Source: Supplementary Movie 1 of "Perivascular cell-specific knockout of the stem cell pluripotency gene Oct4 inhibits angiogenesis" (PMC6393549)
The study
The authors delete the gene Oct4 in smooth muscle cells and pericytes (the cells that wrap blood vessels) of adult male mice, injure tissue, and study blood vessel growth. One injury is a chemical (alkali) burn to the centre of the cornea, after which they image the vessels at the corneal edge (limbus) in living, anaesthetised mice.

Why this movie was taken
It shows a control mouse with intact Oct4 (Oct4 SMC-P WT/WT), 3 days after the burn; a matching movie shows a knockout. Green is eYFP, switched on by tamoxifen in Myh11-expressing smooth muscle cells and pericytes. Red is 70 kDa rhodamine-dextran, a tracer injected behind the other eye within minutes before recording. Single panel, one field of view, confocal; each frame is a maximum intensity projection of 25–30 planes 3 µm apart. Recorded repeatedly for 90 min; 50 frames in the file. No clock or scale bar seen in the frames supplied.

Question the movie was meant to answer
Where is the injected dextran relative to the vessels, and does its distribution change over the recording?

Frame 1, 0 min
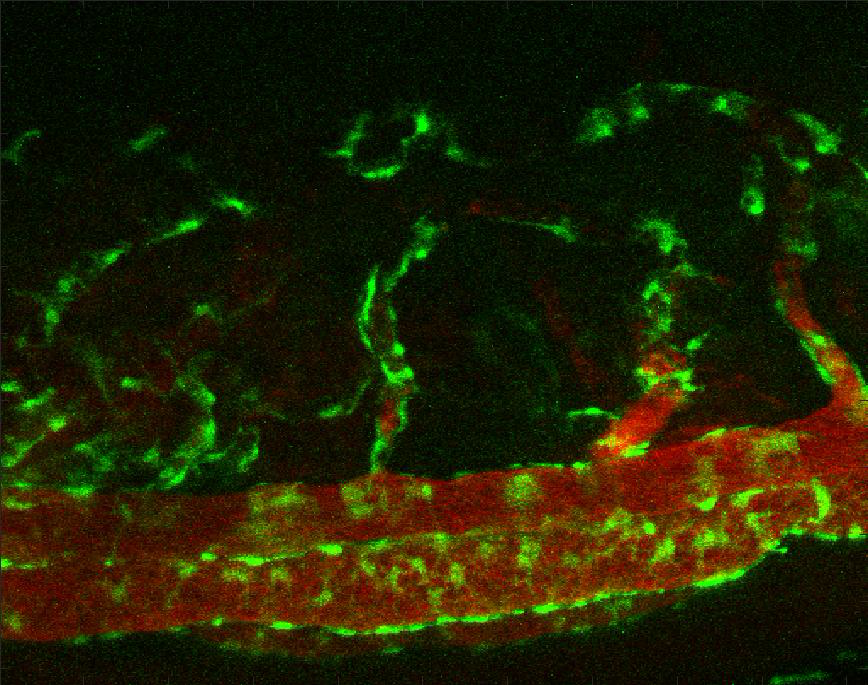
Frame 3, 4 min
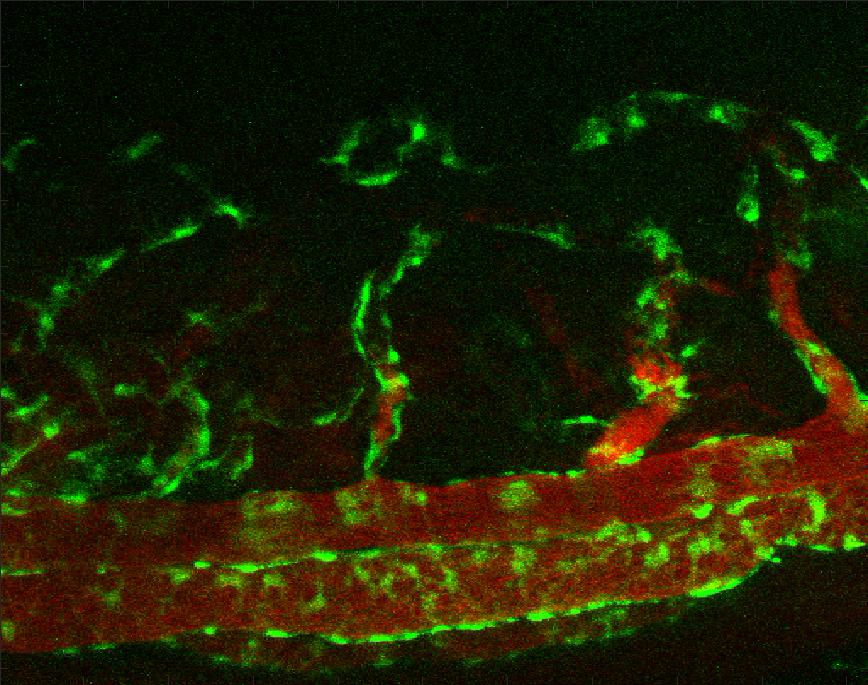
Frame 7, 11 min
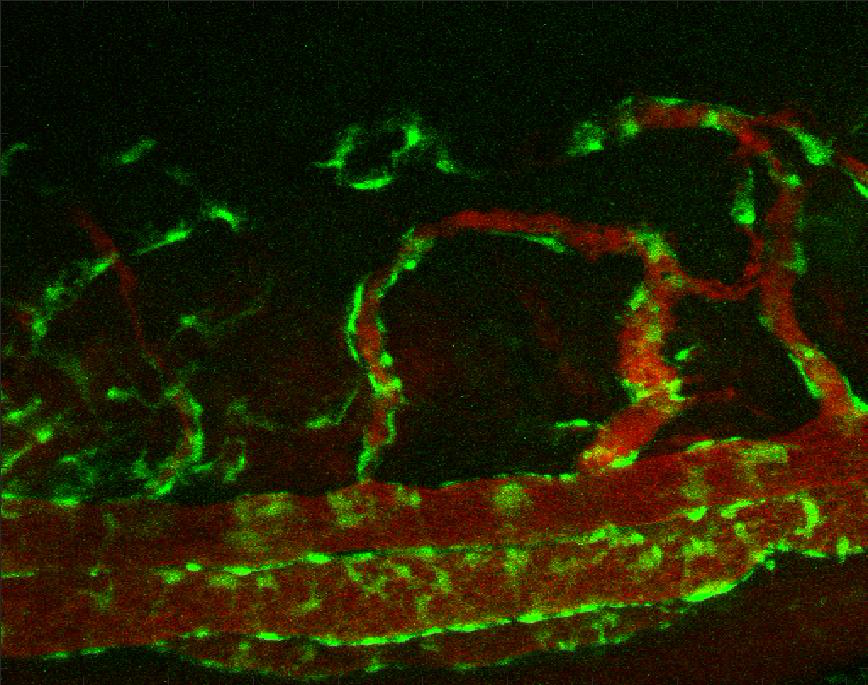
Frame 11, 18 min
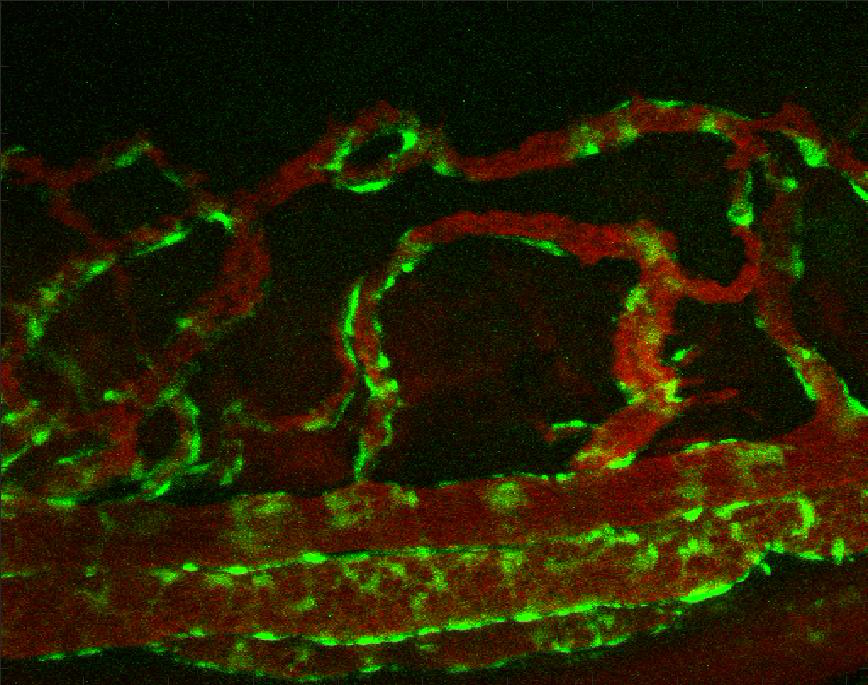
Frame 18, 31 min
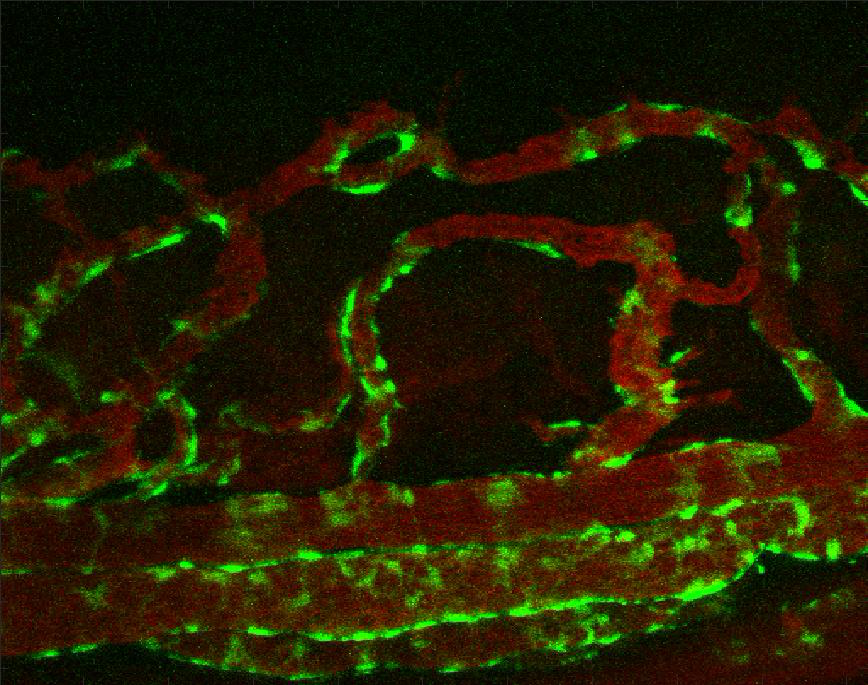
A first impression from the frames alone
Tracer-free segment with dextran at both ends, which fills abruptly. Seen: from 0 to 9 min the branch base below the eYFP cluster is full of dextran, and faint dextran also lies beyond the segment, in the start of the link and in the middle of the arch. The eYFP-covered stretch between them stays largely dark. Below it the tracer front creeps only a short way past the cluster, and by 11 min the stretch and arch fill together. Inference: the segment is not simply the far end of one slow front. A stationary column of packed red cells or adherent leukocytes, a mural constriction at the cluster, or a zero-pressure-difference segment fed from both ends would each exclude plasma until released. This could be local control of perfusion in a young arcade at a mural-cell cluster. Depth change could contribute, but the eYFP cells of the same segment are visible throughout.

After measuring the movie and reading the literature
Stalled limbal arcade suddenly fills with dye
In one vessel arcade of one control mouse, injected dye crept slowly from both feet for about 9 minutes while a little dye already sat further inside, and then the dark stretch filled almost entirely between two frames; stalled flow that restarted is the likeliest reason, but neither flow nor its cause was measured.

The first reader saw a dark stretch with dye at both ends that filled abruptly. The step is real in 1 of 1 arcade, in one animal. Flow, blood cells and pressure were not imaged and single planes were unavailable, so the cause is untested.

At frame 1 dye has already passed the eYFP-cell cluster. Over about 9 min its front advances only about 23 µm. The stretch above is dim, not empty: roughly 10-50% of its later signal, partly a right-wall streak continuous with the side link. Its lower part fills at frame 5, before the main step.

A second front climbs the opposite limb, and all 3 of 3 paths traced have slow fronts. The dark zone is therefore most of an arcade fed from both feet. Between frames 6 and 7 about 208 µm passes half of its later level, except a short piece at the junction one frame later. Both feet then dim by about a fifth to a quarter while the limbal vessel hardly changes. Focus, saturation and drift do not explain this.

The step is not special to this segment. A second burst of equal size at frame 10 fills loops further left, while the right branch fills progressively. This favours unsteady perfusion of several loops over a gate at one cell cluster. It also speaks against a single release of coverslip pressure, so I lowered that cause to about 35%.

Dye beyond the gap may be left from brief early entry. Figure 4a's post-injection panel shows a red spot in the arch while the branch base is mostly unfilled, and left-loop dye halves before refilling. The arch spot is weaker evidence: it falls for one frame and then rises.

Some measurements count against simple stasis or keep rivals open. Fronts stay sharp, even sharpening, where free dextran should spread, so packed cells, a collapsed lumen or counterflow must contribute. Red width at the cluster rises at the step, and wall spacing shifts about 0.2 µm in the direction of release. These are small and brightness-dependent, but local opening is unlikely rather than excluded.

The knockout movie starts filled, so it is no test, and no Oct4 conclusion follows. The paper shows the before and after panels without discussing filling. The nearest opened paper, PMC6045577, follows perfused corneal sprouts but, in the passages read, not this time course. It is a modest case of stalled loop perfusion, with a caution that early low leak may partly reflect unfilled loops.

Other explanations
1. Mural constriction released at the eYFP cluster (about 10%). For: eYFP cells lie there; cluster red width rises 43 to 47 px from frame 6 to 7 and about 60 by frame 13; wall spacing is 0.5 px narrower at frame 5 and 0.1 px at frame 7, the direction a release would give but only about 0.2 µm. Against: tracer is above the cluster at frame 1; red width depends on brightness; large wall widening (2-3 px) comes only after frame 12; fronts and a second filling burst occur elsewhere. A constriction outside the field is not excluded.

2. Packed red cells or leukocytes (about 35% as contributor, about 12% as primary cause). For: sharp slow fronts, weak core, right-wall streak. Against: no cells labelled; stasis would produce the same column.

3. Collapsed lumen re-inflating (about 30% as contributor). For: red widths rise in the cluster, base and right branch (right branch 26 px at frame 6 to 32-33 later). Against: the lower left limb shows no clear rise at half height (13-16 px to frame 14), and upper left-limb wall spacing changes about 0.8 µm, mostly before frame 4.

4. Focus, depth or display artefact (about 3%). Against: eYFP of the segment visible throughout, deep vessel steady, drift smooth, saturation negligible. Single planes are needed to close this.

5. One slow front simply arriving (about 5%). Against: fronts from both feet, tracer beyond the gap at frame 1, and a step at least 45 times faster than the base front's creep.

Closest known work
Nearest opened: PMC6045577 (keyword passages), time-lapse of wounded mouse cornea with dextran and NG2 pericytes. Same: tissue, tracer type, perfusion of sprouts, flow direction, pruning. Different: suture wound; the passages read describe no two-footed fronts or sudden filling.

PMC9867460 (opened, passages): filling order of human corneal neovessels by quadrant, not within one arcade.

PMC5705208 (opened, passages): pericyte constriction and no-reflow in heart capillaries; here no clear narrowing at the cluster.

PMC5567377 (opened, keyword search found no match): capillary flow during remodelling.

Left as possibly new: only the time course in this one post-burn arcade. My searches were limited; stalled loops with two feeds are familiar from general knowledge, for which I opened no direct source.

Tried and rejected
Bleed-through: too small. Focus change: deep vessel steady. Saturation and repeated frames: negligible. Drift jump at frames 6-7: none. Uniqueness of the step to this segment: rejected, a second equal burst occurs at frame 10. Knockout repeat: not testable, already filled. Segment lumen width before filling: tracer too weak to measure.

Unexplained: the eYFP inner peaks over the cluster and upper segment fade after filling, roughly by half or more by frame 21 on the plotted profiles. This could be cell spreading, rotation or optical change; I did not resolve it.

